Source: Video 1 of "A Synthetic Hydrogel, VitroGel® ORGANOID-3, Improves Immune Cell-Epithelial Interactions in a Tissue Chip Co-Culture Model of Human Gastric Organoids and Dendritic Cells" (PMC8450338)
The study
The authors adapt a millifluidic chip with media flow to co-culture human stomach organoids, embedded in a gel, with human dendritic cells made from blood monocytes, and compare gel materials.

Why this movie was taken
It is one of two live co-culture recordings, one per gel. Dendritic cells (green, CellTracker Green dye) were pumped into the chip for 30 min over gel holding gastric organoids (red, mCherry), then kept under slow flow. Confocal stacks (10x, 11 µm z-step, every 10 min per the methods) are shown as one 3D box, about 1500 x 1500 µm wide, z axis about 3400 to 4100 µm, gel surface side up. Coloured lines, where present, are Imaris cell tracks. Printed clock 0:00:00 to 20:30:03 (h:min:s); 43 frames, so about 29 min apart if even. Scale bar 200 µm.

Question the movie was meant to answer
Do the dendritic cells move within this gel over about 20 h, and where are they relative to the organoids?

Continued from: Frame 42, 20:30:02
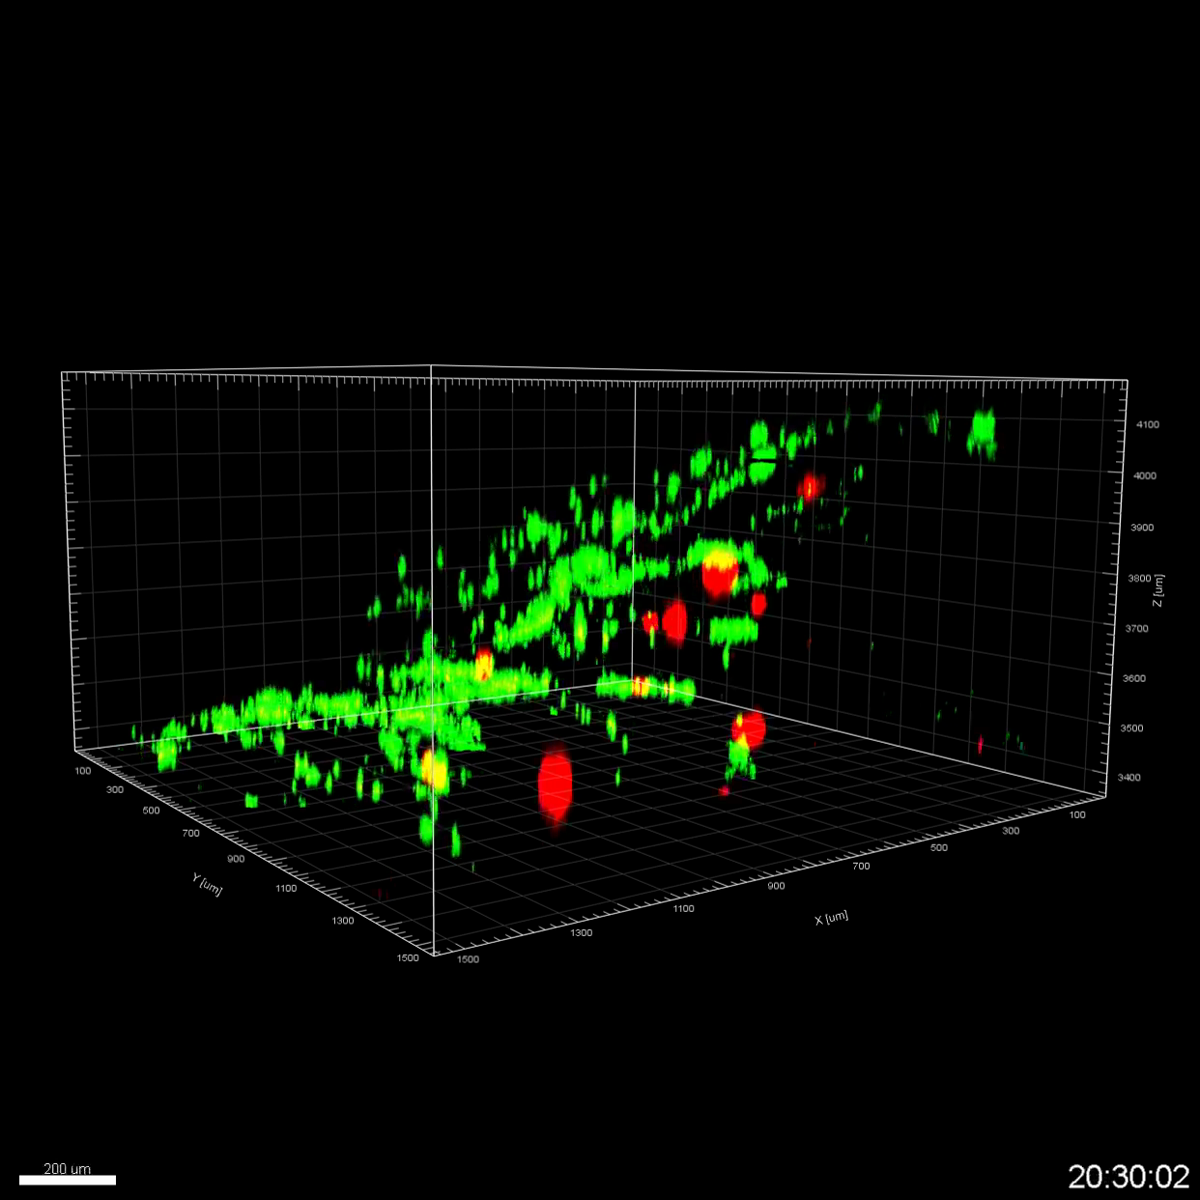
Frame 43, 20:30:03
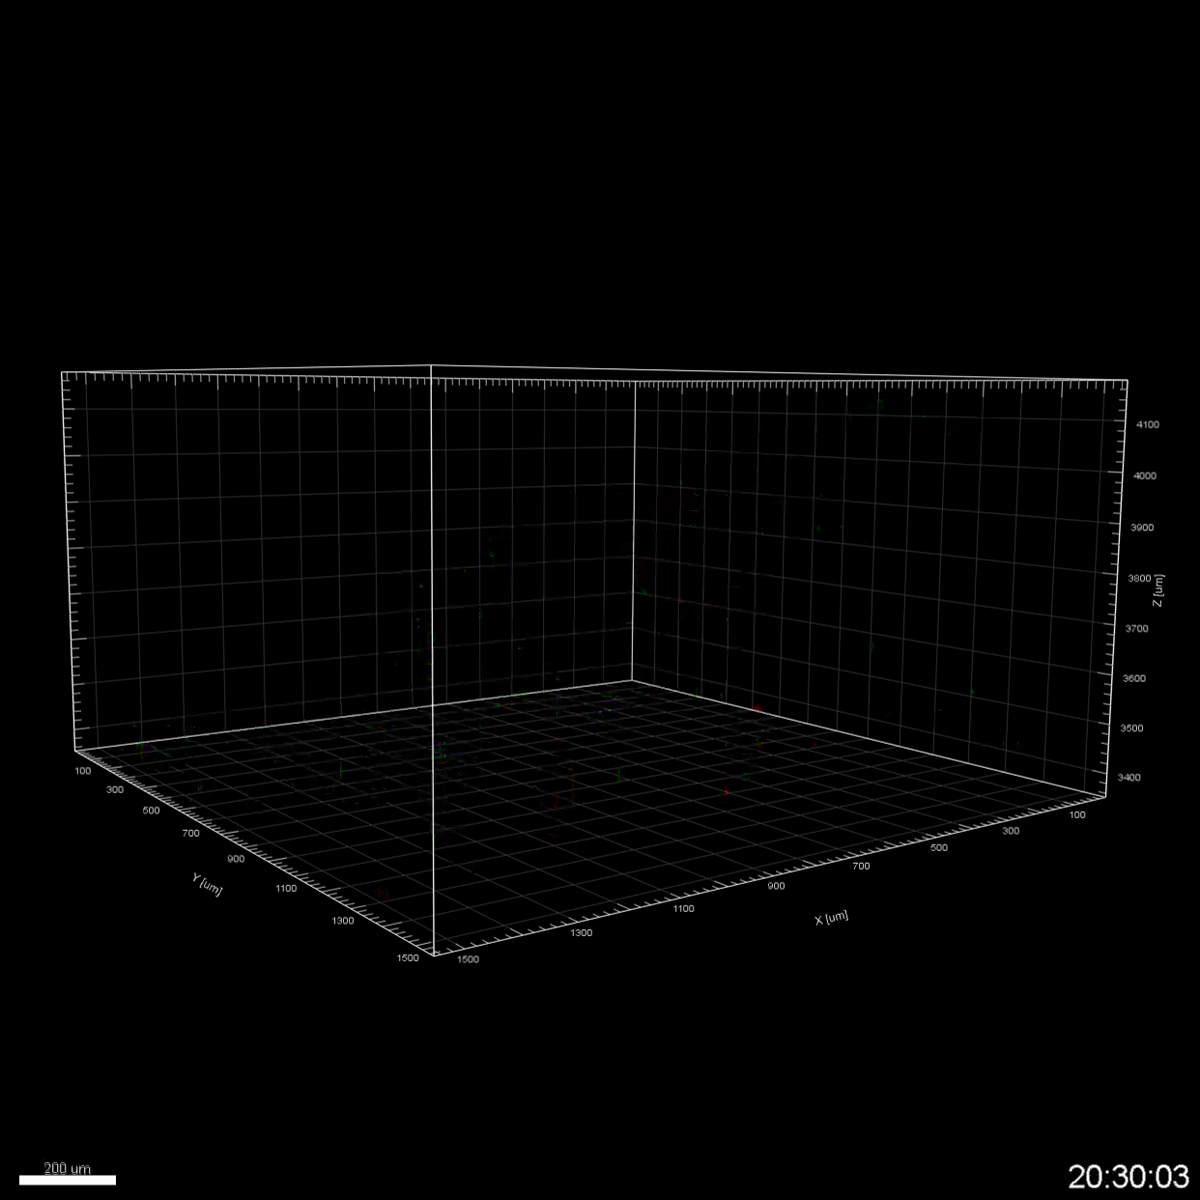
The living system gives no new information here: dendritic cells and organoids vanish together while the clock advances only one second, so this is almost certainly an empty final time point. The companion recording in the other gel ends the same way. Biology could not do this so fast. Dying dendritic cells would leak CellTracker over minutes or longer, and slow flow could not pull gel-held organoids out along with the surface layer. The faint specks left are probably video residue rather than surviving cells.

The last usable state is therefore the previous one, with dendritic cells clustered in their layer, a few paused below it, and the organoids in place. The late upward shift beneath the dye-covered organoid and the small mCherry spot remain single observations that cannot be confirmed.

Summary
This chip models how dendritic cells reach gastric epithelium through a matrix. Medium delivers the immune cells, the gel surface probably stops most of them, and crawling and adhesion rearrange the population afterward. Between 0:00 and 0:30, hundreds of CellTracker-labelled cells settle as a sloping layer, much too fast for crawling or division. From 2:30 to 5:00 the layer opens gaps and gathers into clumps, probably through short crawls and cell-cell adhesion. By the end the area covered by dendritic signal has fallen by nearly 40% while its brightness hardly changes, which fits clumping and wash-off better than uniform dye loss.

From 5:30 a few dendritic cells appear below the layer, advance tens of micrometres and pause for hours. By 15:00 several form a short row, and another lies about 60 µm farther down by 18:30. Beneath one dye-covered organoid, bodies appear, shift and rejoin between 13:00 and 20:30. The gel holds the mCherry organoids nearly in place while several round up or enlarge. Dendritic signal covers one persistently, caps another, and comes and goes on others. The last usable time is 20:30:02; the next frame is almost certainly an empty time point.

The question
The movie answers partly. Some dendritic cells probably move within the gel, but only in short, intermittent steps, and the main layer does not invade over 20 h. Bodies below the layer at 11:00 and 17:00, absent there at 2:30, are the best evidence. No cells are tracked, the gel surface is unmarked, and cells could enter dips from the side. The low end of the layer stays at one level throughout, so a firm surface or the limit of imaging may hide descent there.

Most dendritic cells stay in the layer, at or above the organoids. At 17:00 they overlap or cap several organoids near it, and a deep group, present by 2:30, lies beside the farthest one, which later overlaps a small dendritic body. The tall, deep organoid never gains a clear neighbour. Projection cannot prove contact. In the companion recording dendritic cells already lie among larger organoids at its start, so the two movies do not isolate the gel's effect.

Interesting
First, the tall organoid more than doubles its outline between 0:00 and 8:00, widening from roughly 35 to 65 µm, then holds steady. An mCherry body near the layer's upper end, not visible at the start, brightens until the end. Epithelial growth, lumen swelling or rising mCherry could explain this. I am fairly sure of the change but not its cause; membrane and proliferation labels, with organoids cultured alone, would test it.

Second, CellTracker signal covers almost a whole organoid from 3:00 on but only caps another, where it shrinks from about 80% of the outline at 2:30 to 30% at 9:30 and recovers to half by 13:00. Dendritic cells may coat and leave the epithelium, or epithelium may take up dye or dendritic debris. The overlap is clear, its meaning is not; high-resolution sections with a dendritic-cell marker such as CD11c would separate these.

Third, the farthest organoid moves about 30 µm farther than the tall organoid toward its deep dendritic group between 2:30 and 8:00, then drifts sideways no more than the tall one does. Cell traction or gel relaxation could carry it. Confidence is moderate for the movement and low for traction; beads in the gel and myosin inhibition would test this.

